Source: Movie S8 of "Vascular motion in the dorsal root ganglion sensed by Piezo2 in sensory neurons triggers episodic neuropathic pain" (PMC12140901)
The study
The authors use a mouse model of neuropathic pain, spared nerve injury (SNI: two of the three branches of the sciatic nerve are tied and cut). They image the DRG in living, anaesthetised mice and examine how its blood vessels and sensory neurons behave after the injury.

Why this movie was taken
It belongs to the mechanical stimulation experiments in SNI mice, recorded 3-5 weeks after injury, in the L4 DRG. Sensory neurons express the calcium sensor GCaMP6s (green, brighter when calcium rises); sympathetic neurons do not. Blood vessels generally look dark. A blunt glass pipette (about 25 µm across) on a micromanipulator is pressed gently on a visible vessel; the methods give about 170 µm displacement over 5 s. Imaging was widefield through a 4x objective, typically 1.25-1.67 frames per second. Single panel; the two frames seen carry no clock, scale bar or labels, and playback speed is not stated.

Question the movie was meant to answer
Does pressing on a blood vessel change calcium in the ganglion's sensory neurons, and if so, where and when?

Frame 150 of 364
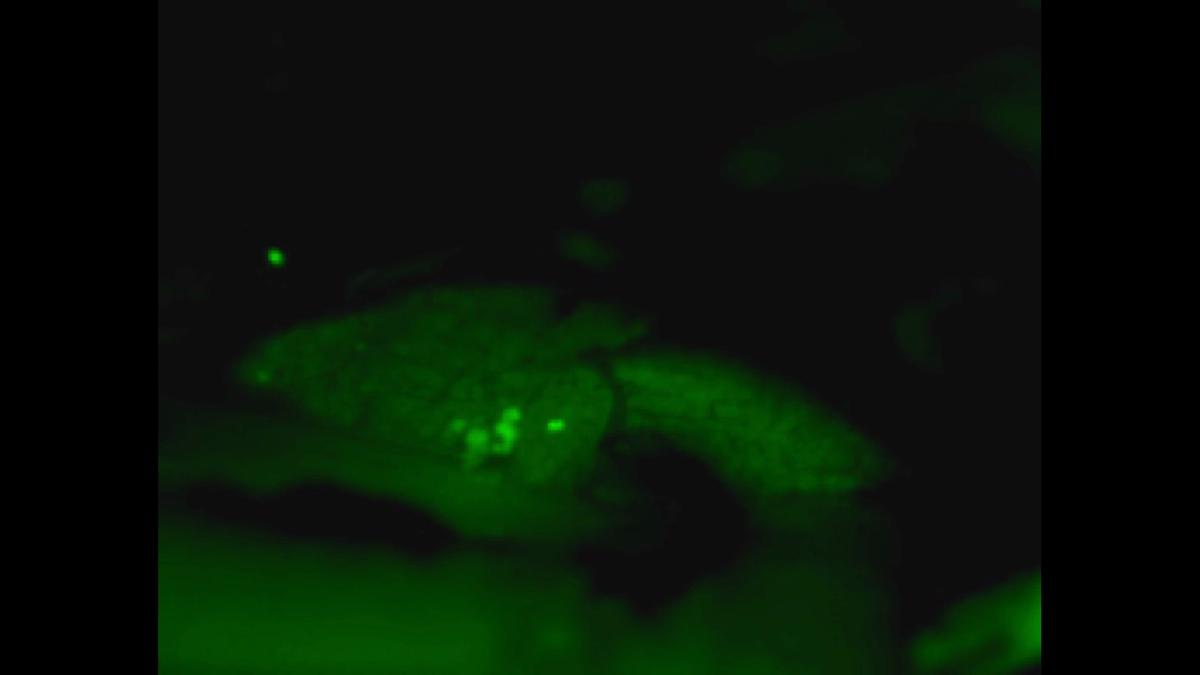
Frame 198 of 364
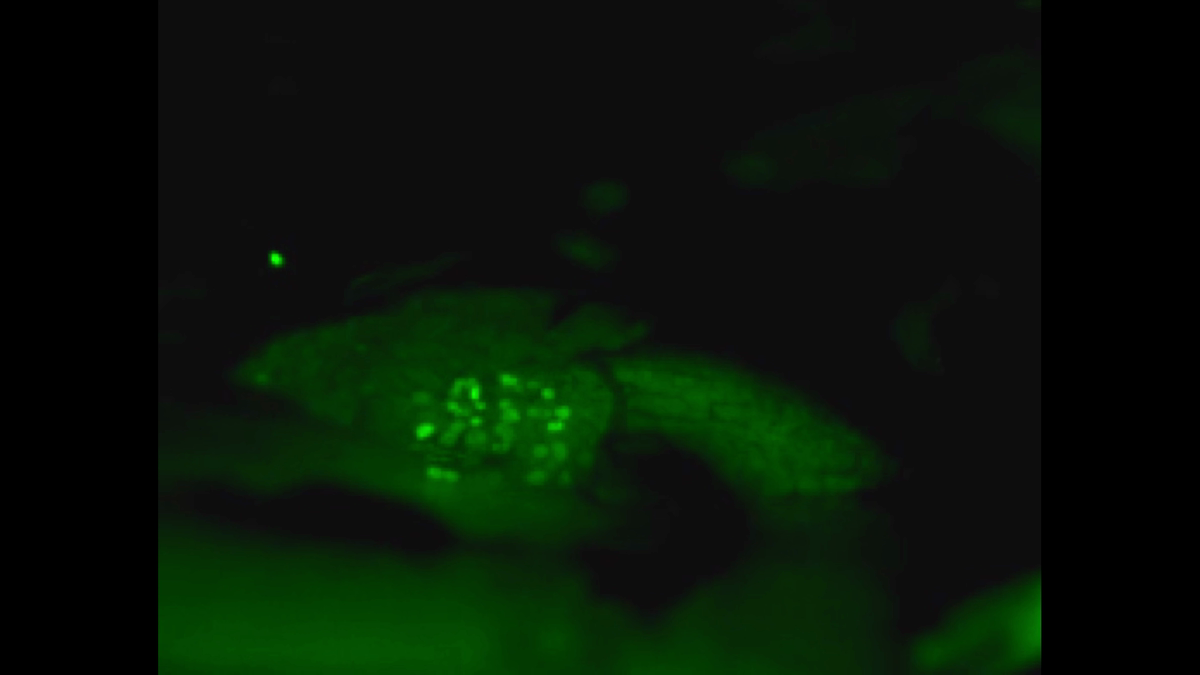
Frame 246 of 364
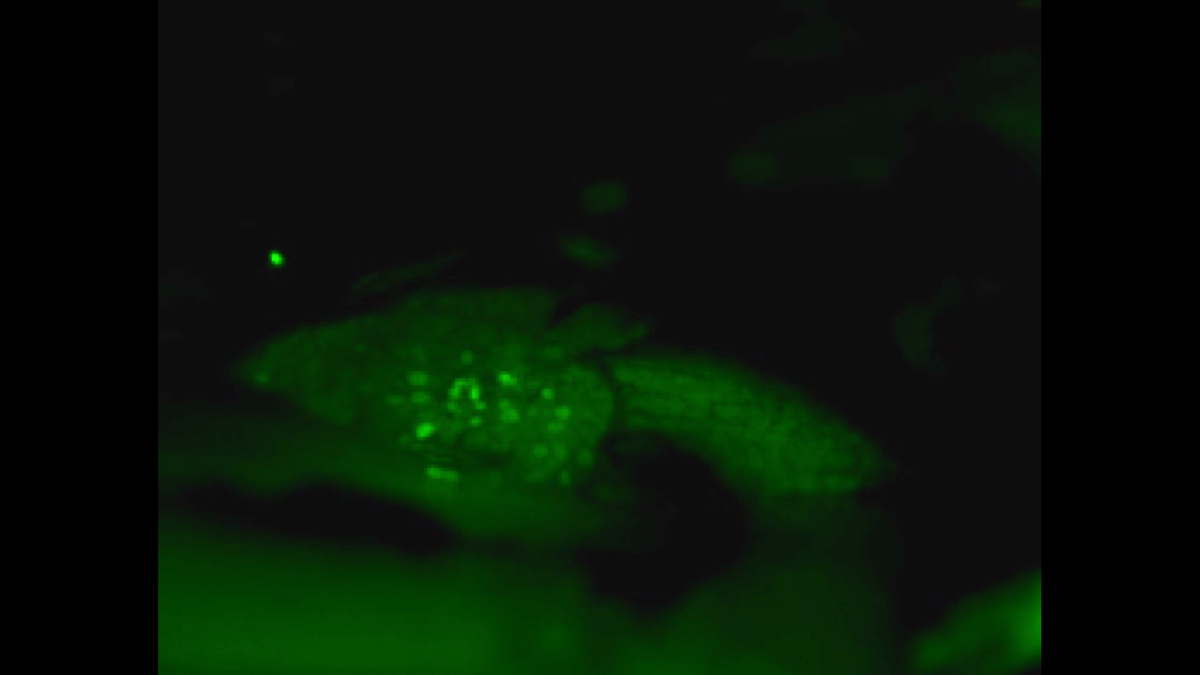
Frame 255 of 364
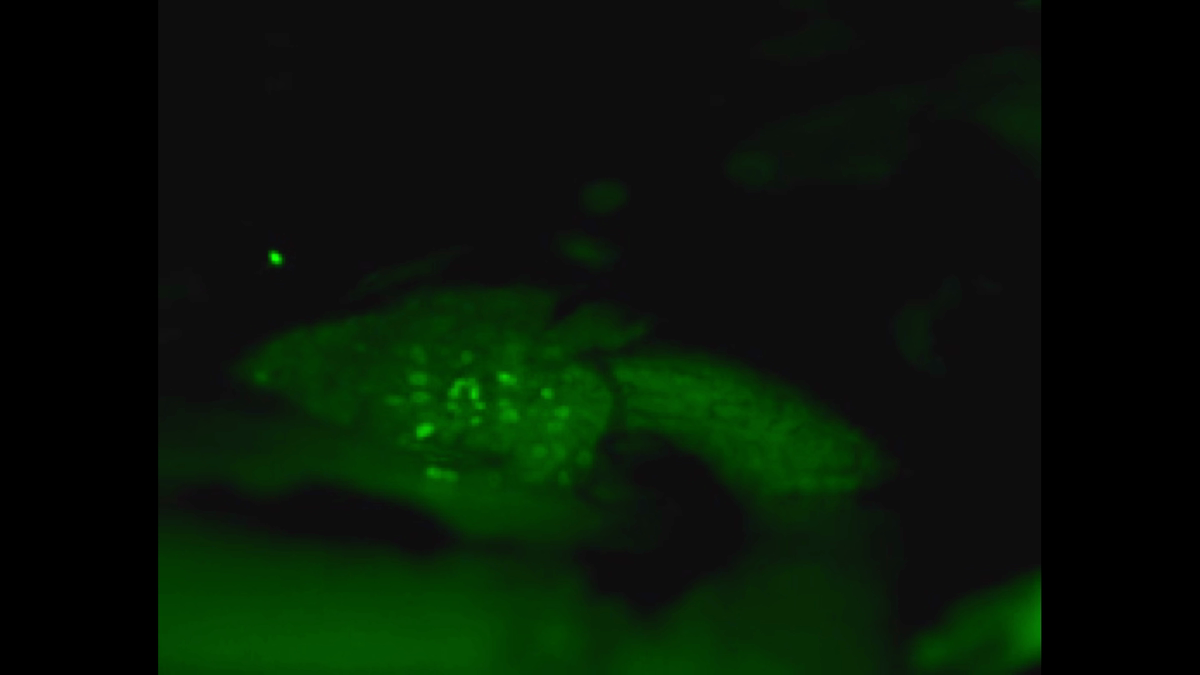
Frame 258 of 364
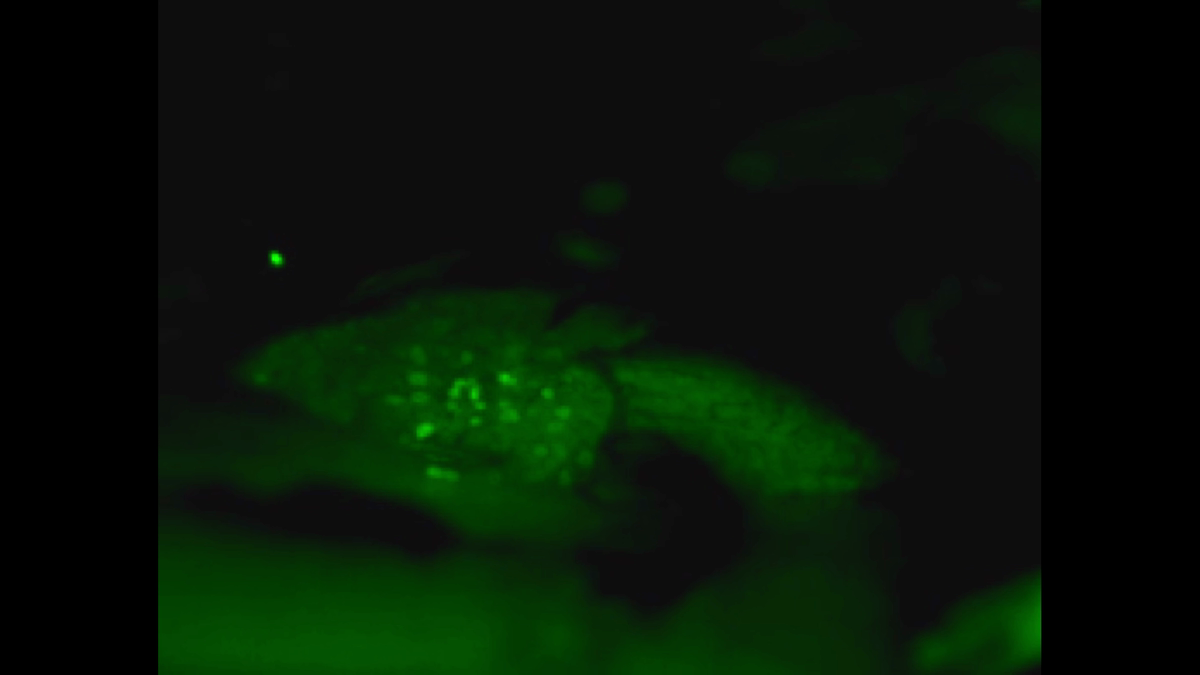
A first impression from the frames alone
Local indentation is followed by a slow, decelerating, cell-by-cell calcium spread. Seen: one neuron beside the dark patch lights at 127-128, about ten are lit by 150 and about forty by 198. Only a few more join on the outer flank up to 246. Cells on the curved-dark-line side are reached by about 174-182, whereas later advance covers only a few cell widths in a similar time. Established: an elastic strain or direct electrical signal would cross this distance far faster. Inference: the slowing front looks more like a diffusing or regenerating chemical signal (ATP, potassium, a vessel-derived messenger) or glial coupling than stretch alone. Creeping pressure remains possible, because the patch persists.

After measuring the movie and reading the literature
Pressing one spot starts an outward neuron wave
In one recording from one nerve-injured mouse, pressing a sensory ganglion with a glass tip was followed by 42 neurons lighting up roughly in order of their distance from the tip, over what was probably about a minute; what carries the signal is untested.

What is missing comes first. This is one event in one animal. No second poke-evoked cluster was available in vivo, the one other cluster I measured (spontaneous, S4) did not spread outward, and nothing in the movie tests the carrier: that needs purinergic, gap-junction or Piezo2 block after the first cells fire, or imaging of glia and capillaries.

After nerve injury, groups of neighbouring sensory neurons in the dorsal root ganglion fire together. The source paper proposes that moving vessels trigger them through Piezo2. In Movie S8 a glass tip presses the ganglion, and I asked whether neurons respond together or in sequence.

They respond in sequence. In 42 detected cells, with one false detection in each of two control regions, onset follows distance from the tip (rho 0.92, R2 0.89). A blind search for the centre lands about 7 pixels from the tip; a straight sweep explains only half the variation. Exceptions exist: the nearest cell is second, two other near cells start late, and some far cells ramp up early. Lateral drift is negligible until the pipette withdraws near frame 313, and the indentation's darkness is constant after about frame 127, though axial movement was not measured.

The first reader's numbers need correcting: 6 cells by frame 150, 28 by 198, 42 by 294, so a third joined after 198. Slowing is only suggested: constant speed fits nearly as well (exponent 1.55, interval 1.14-2.08), and dimmer far cells on a curved surface would mimic it.

If the stated acquisition rate and my rough scale hold, the front moves at a few micrometres per second. That would suit diffusion, a glial relay, or slow pericyte contraction. Against a simple released substance, the paper reports that 0 of 31 pokes of cellular areas gave clusters and that mechanosensor block greatly reduces them. I put a chemical or glial relay at about 40%, a travelling vascular trigger at 35%, and strain or pressure at 20%.

Clusters in S4 and S7 seem by eye to enlarge from a focus, unmeasured. Uninjured and cell-poke controls show no spreading cluster by eye; automatic counts there failed through refocusing.

Figure 5D plots staggered traces without positions, and the text places clusters near the poke; I found no spatial ordering. The nearest opened outside paper, PMC9330736, only discusses glia-to-neuron calcium spread in this ganglion. What is left as new is one measured, tip-centred order of onsets: a new instance of a known kind of event.

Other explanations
1) Slow vascular or pericyte contraction travelling from the poked vessel and activating Piezo2 neurons in turn (the authors' mechanism with a travelling trigger). About 35%. For: Piezo2 dependence and vessel-specific pokes (paper). Against: near-circular, not vessel-shaped front; no vessel motion seen over the cluster, but capillaries are unresolved at 4x, so this is untested.
2) Elastic strain with slower accumulation in weakly strained far cells, or creeping tissue pressure. About 20%. For: far cells are smaller and rise more slowly, some ramp early; pipette stays in. Against: stable patch and no lateral drift. Axial creep not measured.
3) Optical or threshold artefact making dim far cells look late. About 3% for the order itself (holds with three onset definitions and cell-shaped sources), but it could well explain the apparent slowing.
4) Coincidental spontaneous cluster. About 2%. Against: origin falls on the tip.

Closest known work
Opened: PMC12140901 (source): the same movie and clusters, staggered traces, clusters near the poke; no spatial order of onsets. Opened (passages): PMC9330736: in vivo DRG imaging, BzATP acting on satellite glia raises neuron excitability; its discussion says satellite glia may take part in calcium waves that spread to neurons by gap junctions and P2 receptors. Same: tissue and a proposed carrier. Differs: drug applied to the whole ganglion at 10 s per frame, no focal poke and no measured front in the passages read. What is left as new: one measured, tip-centred order of onsets in 42 neurons of an injured ganglion. Not opened: PMC5640625 (abstract), mechanically triggered calcium waves in cultured astrocytes by gap junctions then ATP; same kind of event, other cells. PMC11024818 (abstract), satellite glia calcium in pain. The earlier clustered-firing paper (source reference 3) was not retrievable, so whether it describes spread is unknown.

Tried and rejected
Drift artefact: registration stable until retraction. Visible continued pressing: patch flat after 127. Unordered onsets: permutation. Straight sweep or tilt: plane R2 0.54. Neighbour relay beyond the radial trend: not shown, p 0.11. Square-root-of-time law: not separable from constant speed. Repeat in S4: baseline cluster negative, PE clusters not measured because the script failed. Automatic negative control in S9 and S10: failed, refocusing. First onset script ran out of memory. No calls remained to rerun these.

